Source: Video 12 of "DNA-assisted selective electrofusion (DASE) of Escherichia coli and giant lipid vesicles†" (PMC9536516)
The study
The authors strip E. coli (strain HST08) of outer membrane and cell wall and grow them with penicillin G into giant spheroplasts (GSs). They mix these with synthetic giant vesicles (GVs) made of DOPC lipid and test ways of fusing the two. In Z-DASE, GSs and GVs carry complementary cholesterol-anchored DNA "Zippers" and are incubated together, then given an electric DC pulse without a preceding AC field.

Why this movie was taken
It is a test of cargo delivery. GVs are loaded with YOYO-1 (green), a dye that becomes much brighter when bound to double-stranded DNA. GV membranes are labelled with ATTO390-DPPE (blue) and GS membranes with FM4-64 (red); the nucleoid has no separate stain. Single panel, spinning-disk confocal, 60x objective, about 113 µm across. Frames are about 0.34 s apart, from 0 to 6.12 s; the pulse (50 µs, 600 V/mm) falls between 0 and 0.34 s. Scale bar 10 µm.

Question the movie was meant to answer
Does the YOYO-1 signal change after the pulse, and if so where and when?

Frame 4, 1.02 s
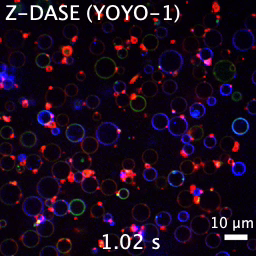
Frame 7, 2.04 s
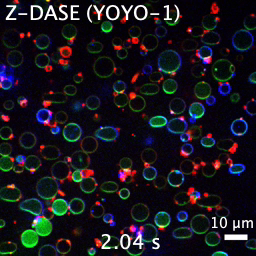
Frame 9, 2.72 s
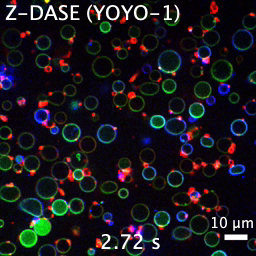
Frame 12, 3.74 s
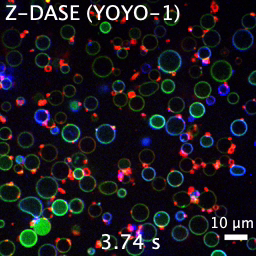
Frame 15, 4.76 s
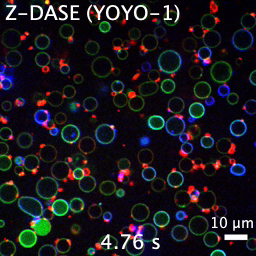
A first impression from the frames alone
The knotted YOYO-1 body might be a nucleoid inside a large spheroplast. Seen: a faint YOYO-1 spot lies inside this body from frame 2, before the pulse. It is bright and knotted at frames 8-10, then a haze, then a compact spot at frames 16-19. The host rim shows weak FM4-64 and little ATTO390 before the pulse. Inference: the host may be a giant spheroplast, not a vesicle, and the structure its chromosome, slightly stained beforehand and more strongly afterwards. That would make it the delivery event the movie sought, and would mean some thin FM4-64 rims are the true spheroplasts while compact bodies are smaller cells or debris. Dye exchange makes rim identity uncertain, and focus changes could produce the brightening.

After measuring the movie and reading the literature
A glowing knot in a vesicle, identity unproven
A clump stained by a DNA dye moves about inside one thin-walled sphere and was already stained before the electric pulse, but the sphere's wall looks like those of the surrounding vesicles, so the movie does not show dye being delivered to a bacterium's chromosome.

The movie was made to show vesicle-borne YOYO-1 reaching spheroplast DNA after a pulse. The first reader asked whether one thin-rimmed body with a green knot is a large spheroplast showing its chromosome. What would decide this, a z-stack, a second DNA stain or a cytoplasmic marker, is not in the data.

The knot is real: one body among 58 thin rims tested. It is absent in frame 1, present from frame 2 to 19, largest at frames 8-10, hazy at frame 12 and compact at the end. It wanders and stretches from about 2 to nearly 4 um. The pulse falls between frames 6 and 7, when green jumps across the field and vesicles deform; Fig. 8 uses a shifted clock. The knot was therefore stained before the pulse, which weakens it as a delivery event.

Its later brightening is undecided. At frame 7, when rims rose 2.6-fold, the knot's sum did not change. By frame 9 it was 4.2 times frame 6, against about 3.6-fold for rims, or 3.1 times its own pre-pulse maximum. Before the pulse it already varied more than five-fold, as a small body crossing the focal plane would (inference).

The host looks more like a vesicle than a spheroplast. Its blue dye and red/blue balance are mid-population, although its red dye is higher than in most thin rims. One clear spheroplast here is about five times redder, with a filled core. Fig. S9B shows red dye on a typical vesicle, so a thin red rim is not diagnostic; Fig. S9A, a spheroplast with a modest rim, keeps the other reading alive.

The sister L-DASE movie sharpens the rivals. There a vesicle holds clumps stained before the pulse that also brighten afterwards, without reported spontaneous fusion. Those clumps are rich in lipid dye; this knot is not. That favours DNA, or an aggregate of the Zipper DNA, over lipid, within the limits of colour compression.

The host outline falls to 65% of its radius, the most of 45 rims, but its rim broadens, so it may be leaving focus.

Best reading: a mobile, possibly DNA clump in a vesicle or in a hybrid fused before the pulse. The paper reports rare spontaneous fusion and diffuse filling, but not this body in the passages read; Fig. 8 plots another vesicle in the same field. Related chromosome and giant-cell studies show comparable DNA elsewhere. The finding is real, single and ambiguous, and of low interest.

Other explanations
1. Giant spheroplast with its chromosome (first reader): about 15%. For: DNA-like, lipid-poor clump; above-median FM4-64; GSs exceed 5 um; Fig. S9A shows a GS with a fairly thin rim; staining was later stronger. Against: typical ATTO390, FM4-64 about 5-fold below 1 of 1 clear GS ring measured here; that GS and S9A have filled, diffuse cores. Already stained before the pulse, so not a clean delivery event even if true.
2. Enclosed vesicle, tubule or aggregate of lipid or Zipper DNA stained by YOYO-1: about 20%. For: the L-DASE movie has a vesicle whose pre-stained clumps also brighten after the pulse (sum 3473 to about 13000), where the paper saw no spontaneous fusion. Against: those clumps are cyan; this one is not, though colour compression limits the test and a Zipper-only aggregate need not be blue.
3. DNA entering from the adjacent red clump, which loses red between frames 7 and 8 (mean 117 to 66) as the knot brightens (sum 799 to 2604): about 7%. For: timing fits the late rise. Against: the knot pre-exists and grows on the far side; the small GV touching the clump goes 8 to 136 in green at frame 7.
4. Compression or splice artefact: about 3%. Seen in 18 consecutive frames; no repeated frames.

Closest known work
Nearest: PMC9536516 (opened; source). Same: Zipper GS-GV mixtures, YOYO-1, rare spontaneous fusion without a pulse. Differs: its hybrids fill diffusely. What is left as new: one compact, pre-stained, wandering knot in one thin-rimmed host, not described in the passages read.
PMC11873781 (opened): dye-stained chromosomes expand to about 50 um2 when B. subtilis spheroplasts are lysed by surfactant; osmotic lysis sometimes leaves them minimally expanded. Differs: no vesicle host; here the clump is 1-7 um2.
PMC7264237 (opened): in enlarged bacterial cells nucleoids lie outside FM4-64-positive, DNA-free vacuoles; no pulse or YOYO-1.
PMC6463199 (opened): E. coli giant protoplasts hold large amounts of DNA; no fusion.
PMC8188222 (search result only, not opened): pulsed giant vesicles; a lead for shrinkage only.

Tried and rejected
- First host tracker slid onto the neighbouring vesicle after frame 12; replaced by a constrained one; an independent population tracker gave the same final radius, 6.5 px.
- Green-only blob search and fixed-centre post-pulse search (7 hits including this host) pick up rims after the pulse; not used as counts of similar bodies.
- "The rise is no more than the field's": narrowed, because the knot stayed flat at frame 7 and rose 4.2-fold in sum by frame 9.
- Host-specific shrinkage: outline measure stands, but rim broadening means real volume loss is not claimed.
- A pre-stained spot lies in or on a vesicle at upper right (207 in frame 1); the maximum jumped to rims, so only a hint.
- Literature searches gave no matching report.

